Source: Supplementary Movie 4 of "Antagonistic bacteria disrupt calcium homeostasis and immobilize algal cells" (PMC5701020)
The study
The authors examine how the soil and freshwater bacterium Pseudomonas protegens interacts with the single-celled, biflagellate green alga Chlamydomonas reinhardtii. They test whether orfamide A, a cyclic lipopeptide secreted by the bacterium, has any effect of its own on the algae.

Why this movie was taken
It belongs to a set of before/after recordings of algal drops given either orfamide A or only its solvent, methanol. This one is the 'before' recording of the methanol control: wild-type C. reinhardtii grown in TAP medium, with no bacteria, orfamide A or methanol added yet. A drop of about 20 µl (about 3 million cells per ml) sits on a glass slide. Single panel, bright-field, greyscale, no stain or fluorescent marker; the paper gives ×200 magnification. Cells at different depths in the drop may be in or out of focus. Scale bar 100 µm (red, lower left). 300 frames; no clock is printed, and the frame interval and duration are not stated.

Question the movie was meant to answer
What is the motility of the algal cells in the drop before the solvent is added?

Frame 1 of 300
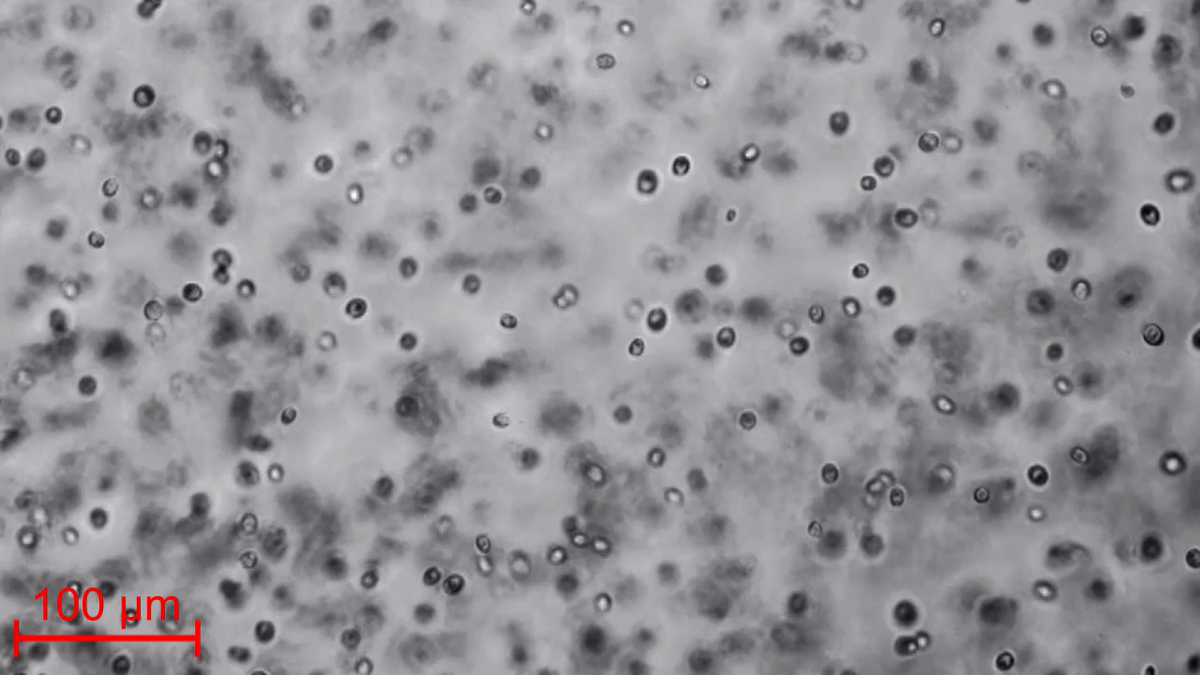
The drop holds single-celled green algae, each normally rowing itself forward with two anterior flagella. In other work on Chlamydomonas, dynein motors bend the flagella in a breaststroke at roughly 50 beats per second, pulling the cell along a helical path at about 100 µm/s or more. ATP powers the stroke, while calcium adjusts waveform and steering, and a strong calcium rise or acid shock can make cells shed their flagella. Motility is therefore a sensitive readout of membrane and flagellar integrity, which a secreted lipopeptide might disturb. This recording sets the baseline for the methanol control, so that any later loss of swimming can be separated from the effects of the solvent or of simply sitting on a slide.

At this moment the algae are dispersed mostly as single, rounded to oval cells about 10 µm across, with intact outlines and no obvious widespread lysis. A few touch or overlap, perhaps as recent daughters or chance neighbours at different depths. Cells occupy the whole depth of the drop, since sharp ones lie among many blurred ones. Some elongated smears may be cells swimming during the exposure, but overlapping defocused cells could look similar. The flagella are not resolved, so motility must be judged from displacement in later frames.

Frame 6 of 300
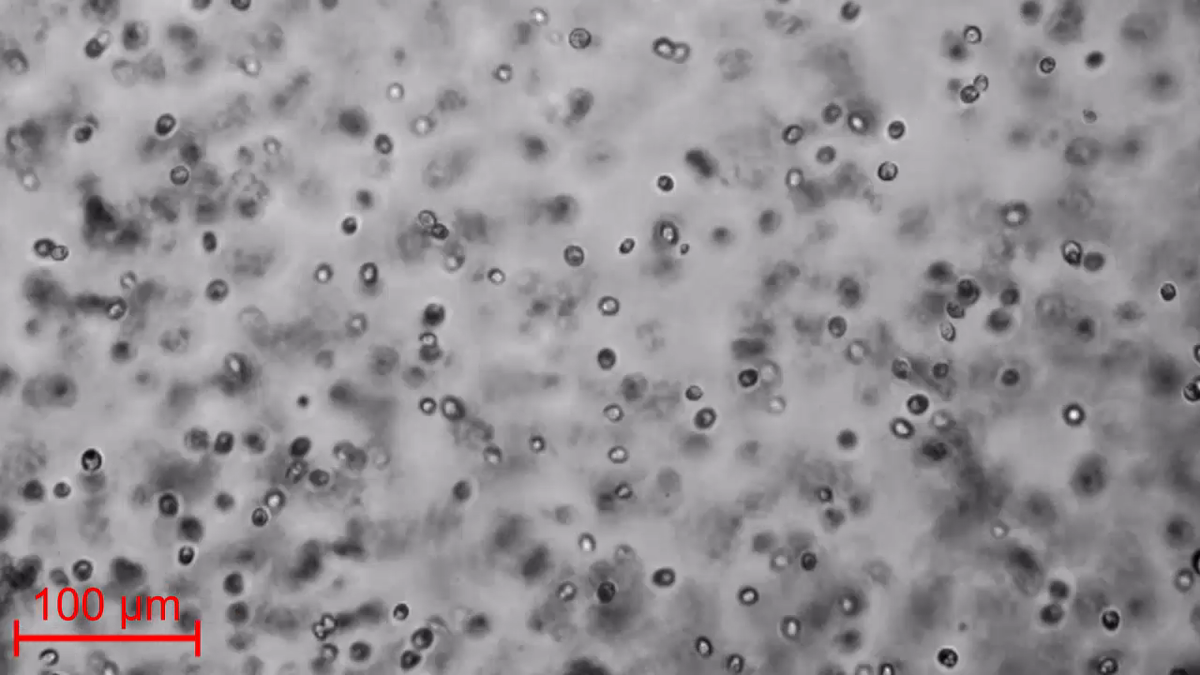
The algae are actively swimming, which is the baseline expected of cells with working flagella. Over five frame steps most in-focus individuals take separate paths. One alga near the right edge travels about 65 µm diagonally up and left, while a round alga right of centre goes about 70 µm almost straight down. A shared current would carry neighbours the same way, so self-propulsion is the better explanation. Without a frame interval, these steps cannot be turned into speeds.

A slow current is also present. Several well-separated objects all shift down and left by about 20–30 µm, and at least three of them look like whole, intact algae. They are probably cells that are not swimming, so the baseline already includes a non-motile minority.

Cells also appear to come into and leave focus, consistent with swimming in depth. Groupings keep changing, so many of the contacts seen at first were probably chance overlaps rather than attached daughters. Outlines remain intact. Flagellar beating itself is still unresolved, so dynein-driven rowing is inferred from displacement.

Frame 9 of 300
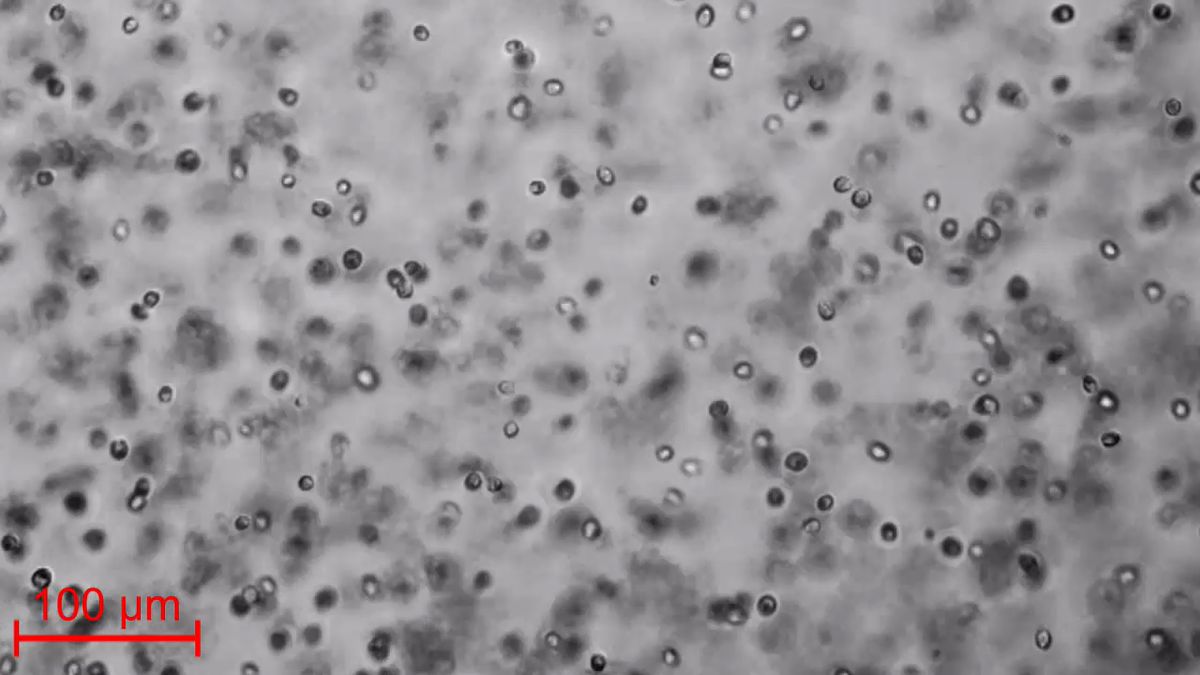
The algae keep swimming independently, and individual cells can now be followed. Over three frame steps, one alga near the upper middle of the drop travels about 70 µm left, another at the lower left goes about 70 µm downward, and a third near the top goes about 50 µm down and left. Two specks much smaller than the algae, probably debris, shift about 20–25 µm down and left, while one at the left barely moves. If they are passive tracers, they suggest weak, uneven drift, too slow to carry the faster cells.

A touching pair near the top appears to move about 30 µm rightward, against those drifting specks, and turns from side-by-side to stacked. One step before frame 6 there are only separate cells at this spot, and another alga swimming left passes close by it at frame 6. The pair is therefore probably two independent swimmers whose paths overlap for a moment, rather than unseparated daughters. Tracked cells share a shorter middle step, more likely uneven frame timing than a collective slowdown.

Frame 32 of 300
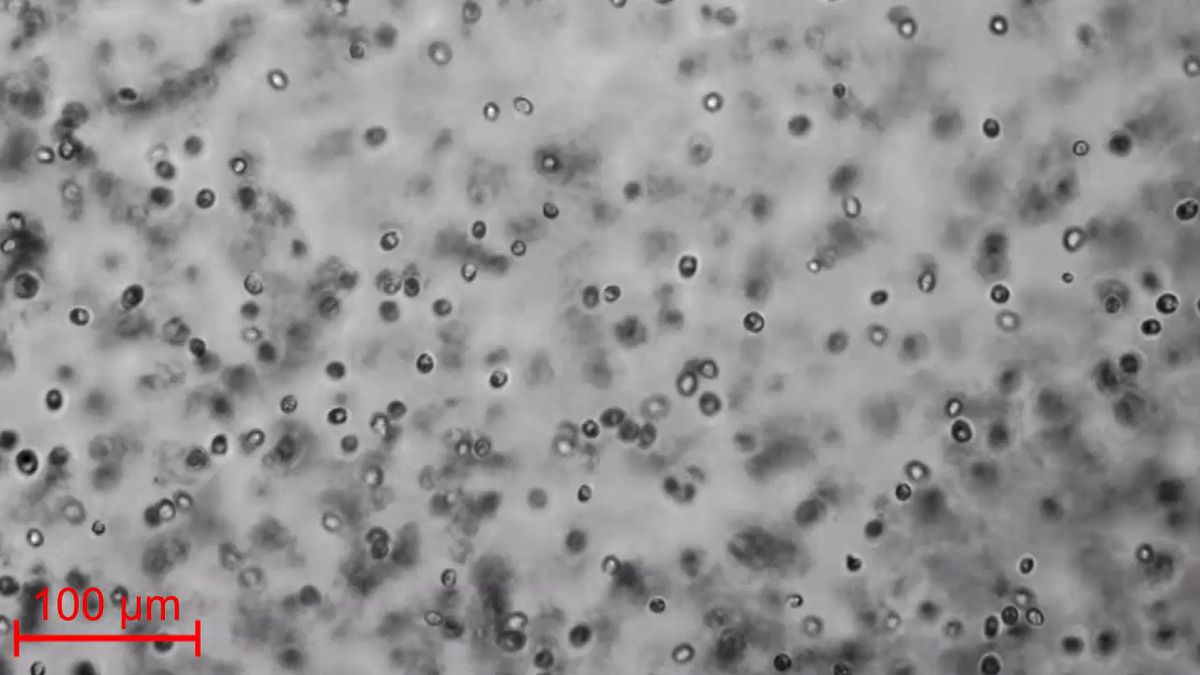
The algae keep swimming, with no visible sign that the population is stopping, settling or clumping. In-focus cells can be followed from step to step. About ninety path segments in this stretch run at roughly 16 µm per frame step relative to the current, in all directions, as expected if each alga is rowed by its own flagella. In other work, Chlamydomonas can stick to surfaces by its flagella, depending on light (PMC7759384), but here no cell holds its place more often than chance neighbours would.

A minority behaves differently. Debris specks glide down and left at about 4–5 µm per step in each direction, and several intact, cell-sized algae travel with them. One oval alga has drifted this way since frame 1. These cells are probably not beating effectively, though flagella are not resolved.

Sharp and blurred cells remain mixed, as expected if algae keep crossing the focal plane, and those in focus keep intact, oval outlines. The upper middle of the drop looks somewhat sparser than the lower part, but this patchiness varies and does not establish phototaxis or another directed response.

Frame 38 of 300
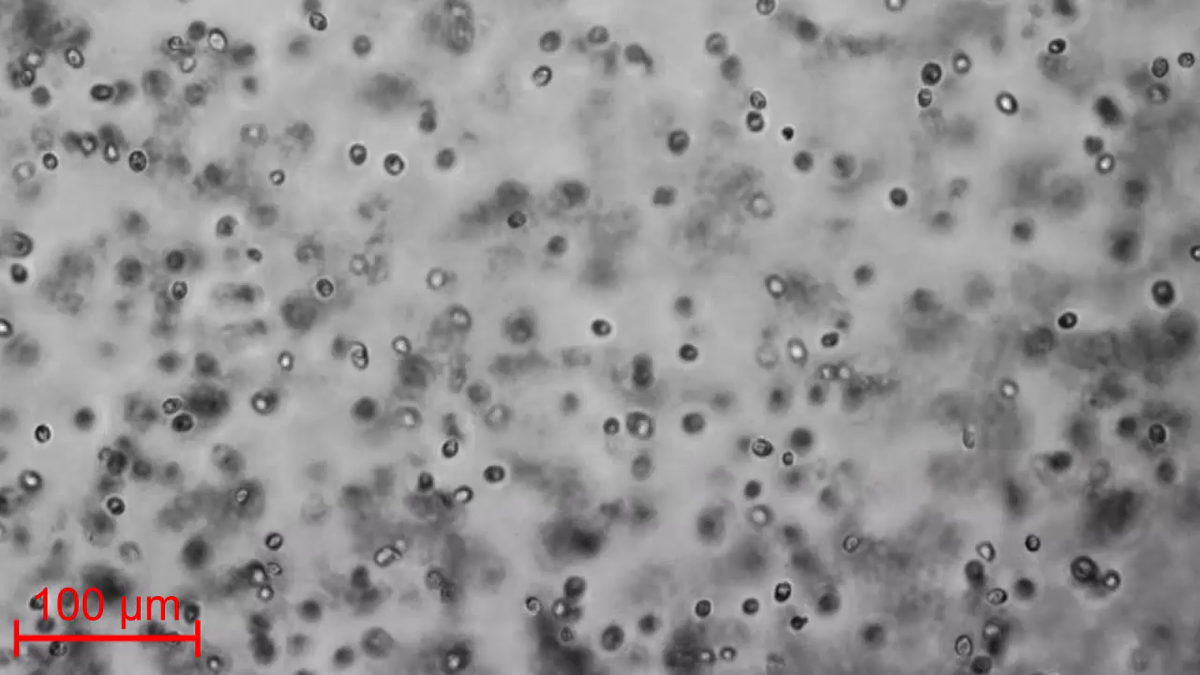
The algae are still propelling themselves, and a drifting speck near the left edge of the drop now gives a local measure of the current. Over the last four frame steps this speck, much smaller than the cells and probably debris, moves about 27 µm down and left. Around it, one alga travels about 60 µm up and left, another about 80 µm left while coming into focus, and a third about 70 µm down and slightly right. Drift may add to these paths, but a shared flow cannot explain such divergent ones, so beating flagella probably drive them.

The speck and the algae share short first and last steps with longer ones between. A passive particle cannot slow its flagella, so this strengthens uneven frame timing over a collective pause. In-focus cells keep intact outlines.

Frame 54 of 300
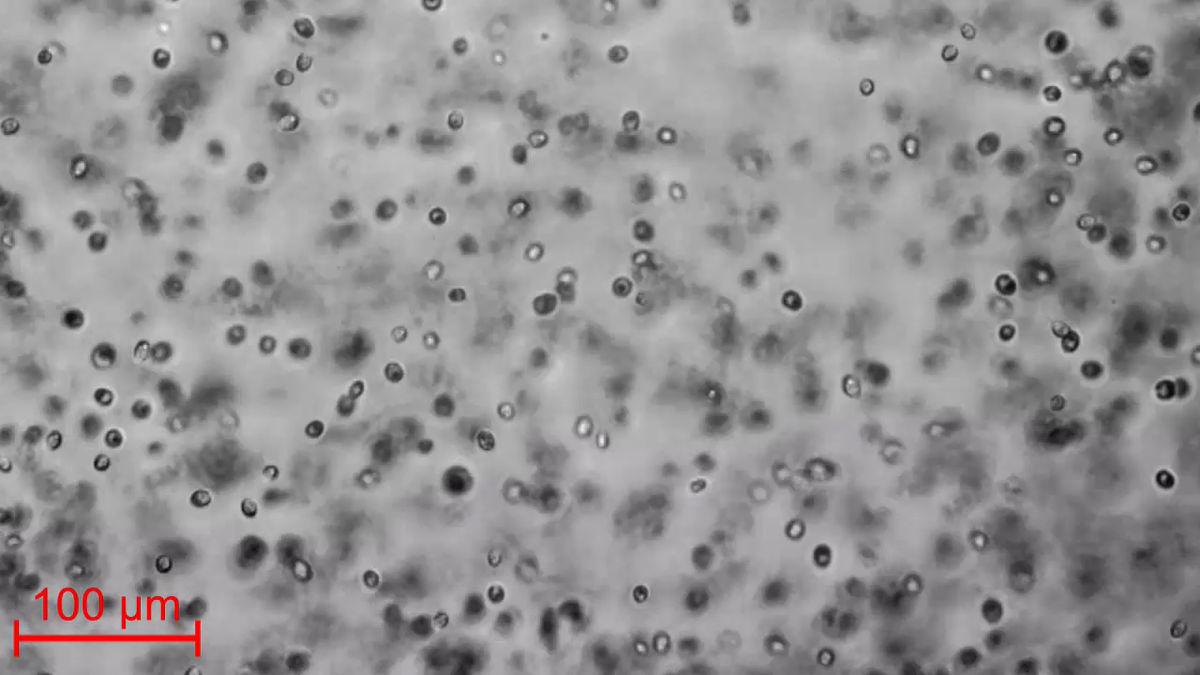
The algae keep swimming at their baseline level, and nothing suggests that cells are newly losing flagella, sinking out or sticking to the glass. Over these 16 frame steps, some 65 followed path segments run at about 16 µm per step relative to the current, the same pace as before, and their headings cover all directions. The slow down-and-left drift is unchanged at about 6 µm per step. A few whole, intact algae move only with it, and they are no more frequent than earlier, so the non-swimming minority is not growing.

The grey clouds and curved bands among the sharp cells do not last. One arc at the left, tens of micrometres long, is gone within two frame steps, so it is probably overlapping defocused swimmers or smeared video rather than a stable clump. Touching pairs also appear, but brief contact cannot tell joined daughters from chance neighbours. The sparser upper middle of the drop fills and empties, which gives no support for directed accumulation. Cells in focus keep intact, oval outlines.

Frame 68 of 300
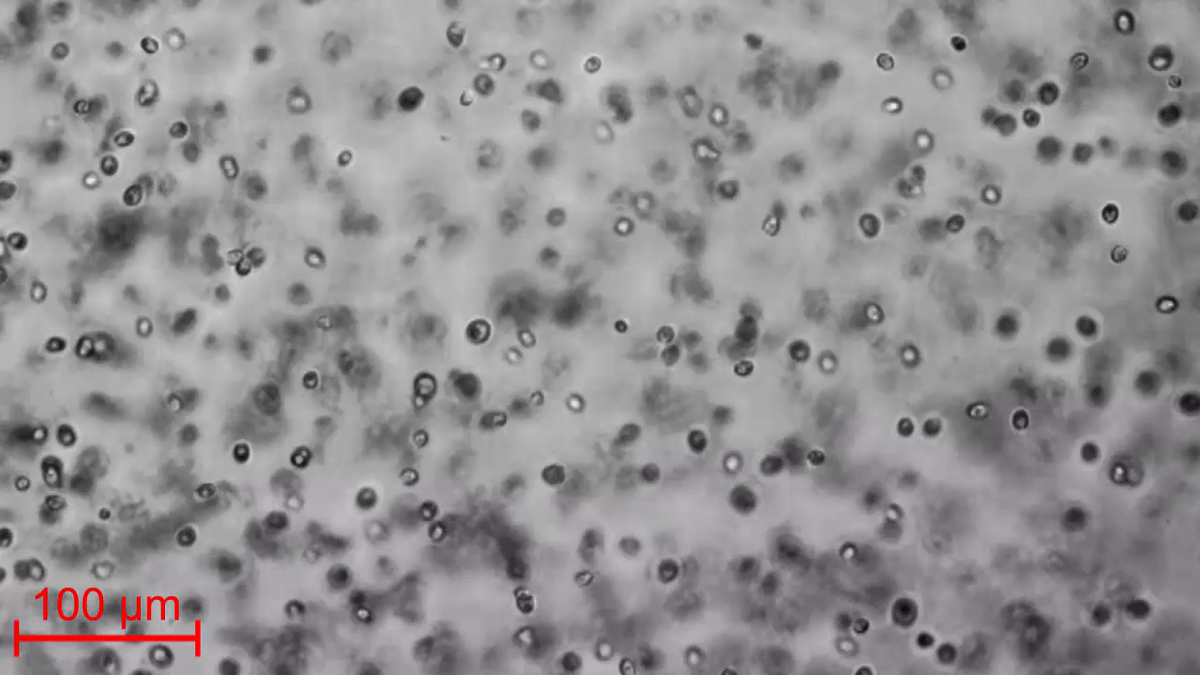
The algae keep swimming at their baseline, and I see no sign of stopping, settling or lasting clumping. About 75 followed path segments run at roughly 15 µm per frame step relative to the current and spread over all headings, so self-propulsion persists rather than mere carriage by flow. No cell clearly holds its place.

A tight group of three or four in-focus cells now lies in the upper left of the drop. In other work, Chlamydomonas divides by multiple fission, producing several similar daughters from one mother (PMC4841777), so such a group could be siblings that have not parted. The group was not there two frame steps earlier, however, and its members gather only in the last step or so, which favours a chance meeting of swimmers. Sharp cells also range from roughly 7 to 13 µm across, which would fit a culture with cells at different stages of growth before division, although focus alters apparent size. The dark bands again appear and vanish within a few frames, so they are probably passing defocused cells. Cell outlines remain intact.

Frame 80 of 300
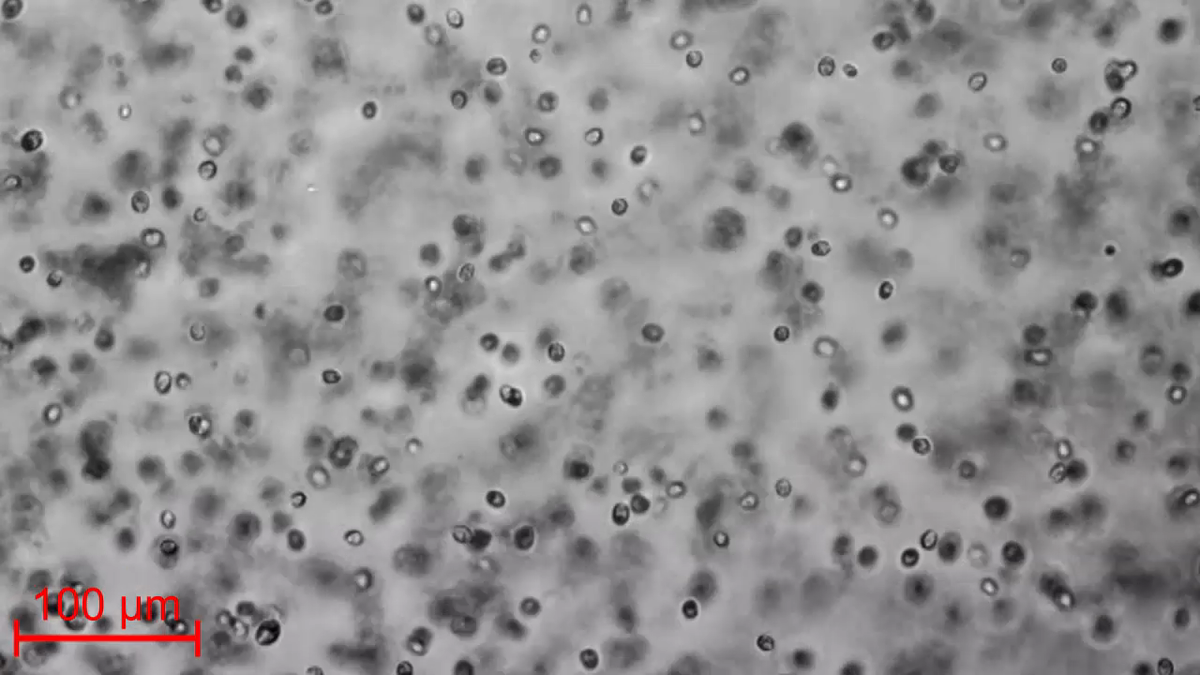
The algae remain self-propelled, and two passive-looking particles now show how little the current contributes. A dark, round speck near the right edge of the drop, about half an alga's width and probably debris or a non-swimming cell, glides steadily left by about 36 µm over the last six frame steps. A tiny bright particle in the upper left moves left by about 24 µm over the last four. Both average about 6 µm per step, consistent with a slow leftward drift.

Drift alone would carry the algae only about one cell width every two frames and preserve their arrangement. Instead, followed swimmers move about 15 µm per step relative to it, in every direction, which supports flagellar rowing. The downward part of the drift has weakened since frame 54.

The tight group in the upper left scatters within a single frame step, its members going different ways. Cells still held together in a mother wall would not part like this, so it was probably a chance encounter. In-focus outlines stay intact.

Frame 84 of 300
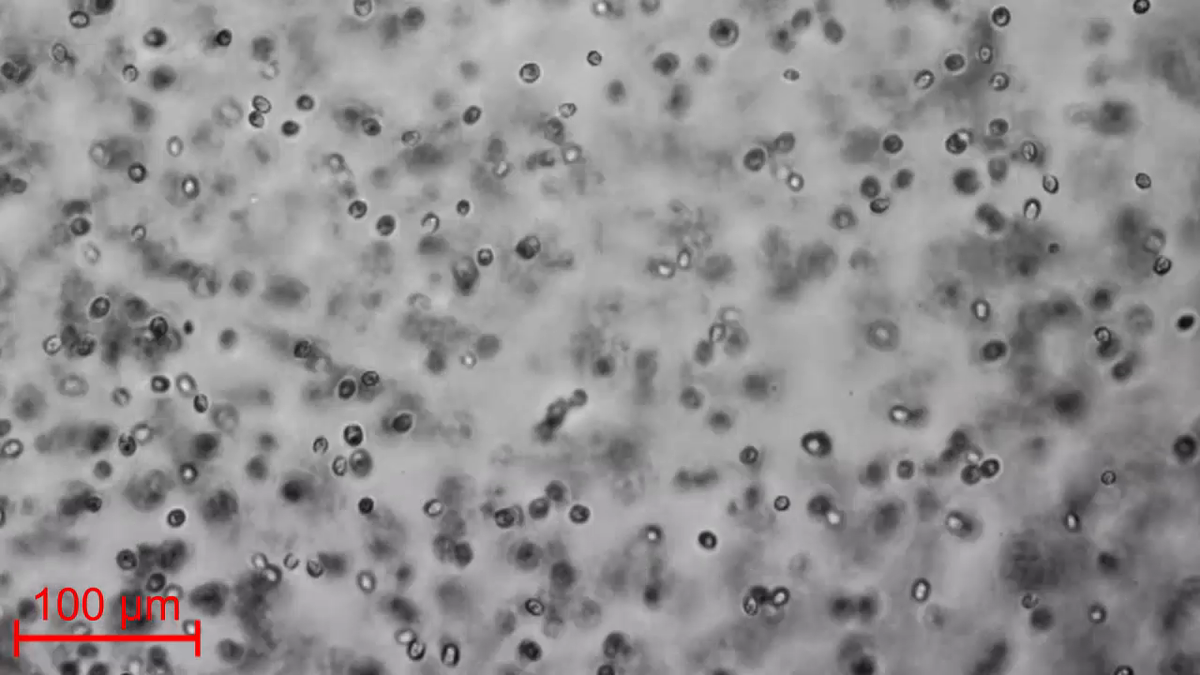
The algae keep swimming, and the background current is now mainly a leftward drift. The two tracers noted at frame 80, hundreds of micrometres apart, each move about 32 µm left over these four frame steps. A third object, a small oval near the top right about 7–8 µm long, travels the same distance in the same direction, as does a larger, intact oval alga farther right. The small one may be debris, but the larger one is probably a cell that is not beating its flagella effectively, so some non-swimmers exist even in this untreated drop.

Meanwhile one alga right of centre travels about 55 µm right and downward, against the drift. Other followed algae also leave the drift's course, at about 17 µm per step relative to it. Flagellar thrust is the likely cause. Tracers and this swimmer share a shorter third step, again pointing to frame timing rather than slower beating. In-focus outlines stay intact.

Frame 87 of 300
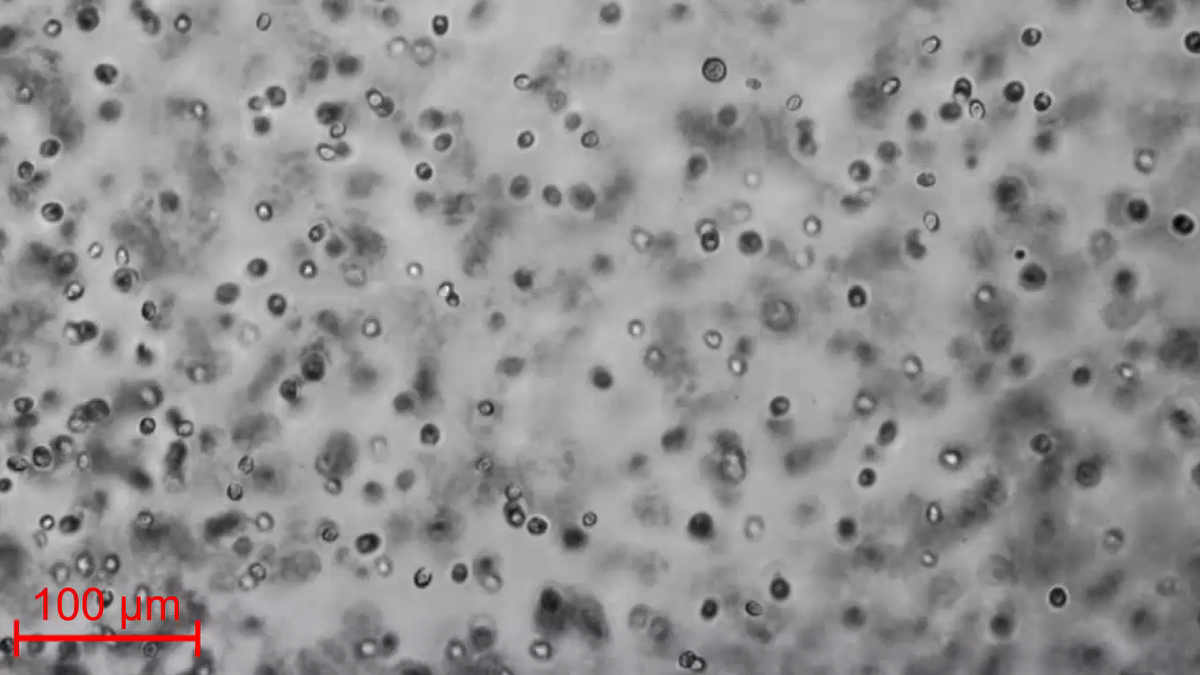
The algae keep swimming at their baseline, and neighbouring cells now differ clearly in how they move. In the lower left of the drop, two nearby algae travel roughly 45 and 55 µm up and left over three frame steps, while a dark speck close by drifts about 28 µm down and left. Flow alone is unlikely to separate them so strongly, so flagellar thrust is probably driving the algae. The speck's downward path also shows that the drift differs from place to place.

Near the top, a large round alga about 15 µm across moves only about 20 µm, almost straight down, while the small oval noted earlier drifts about 20 µm left beside it. Allowing for the current, the large cell advances about 7–8 µm per step, roughly half the pace of other swimmers, so it is probably swimming weakly, although a different flow layer is possible. If it is nearing division, slow swimming would fit, since Chlamydomonas resorbs its flagella before or during mitosis (PMC7077844), but this is a guess.

Speck and algae share a shorter middle step, again suggesting uneven frame timing.

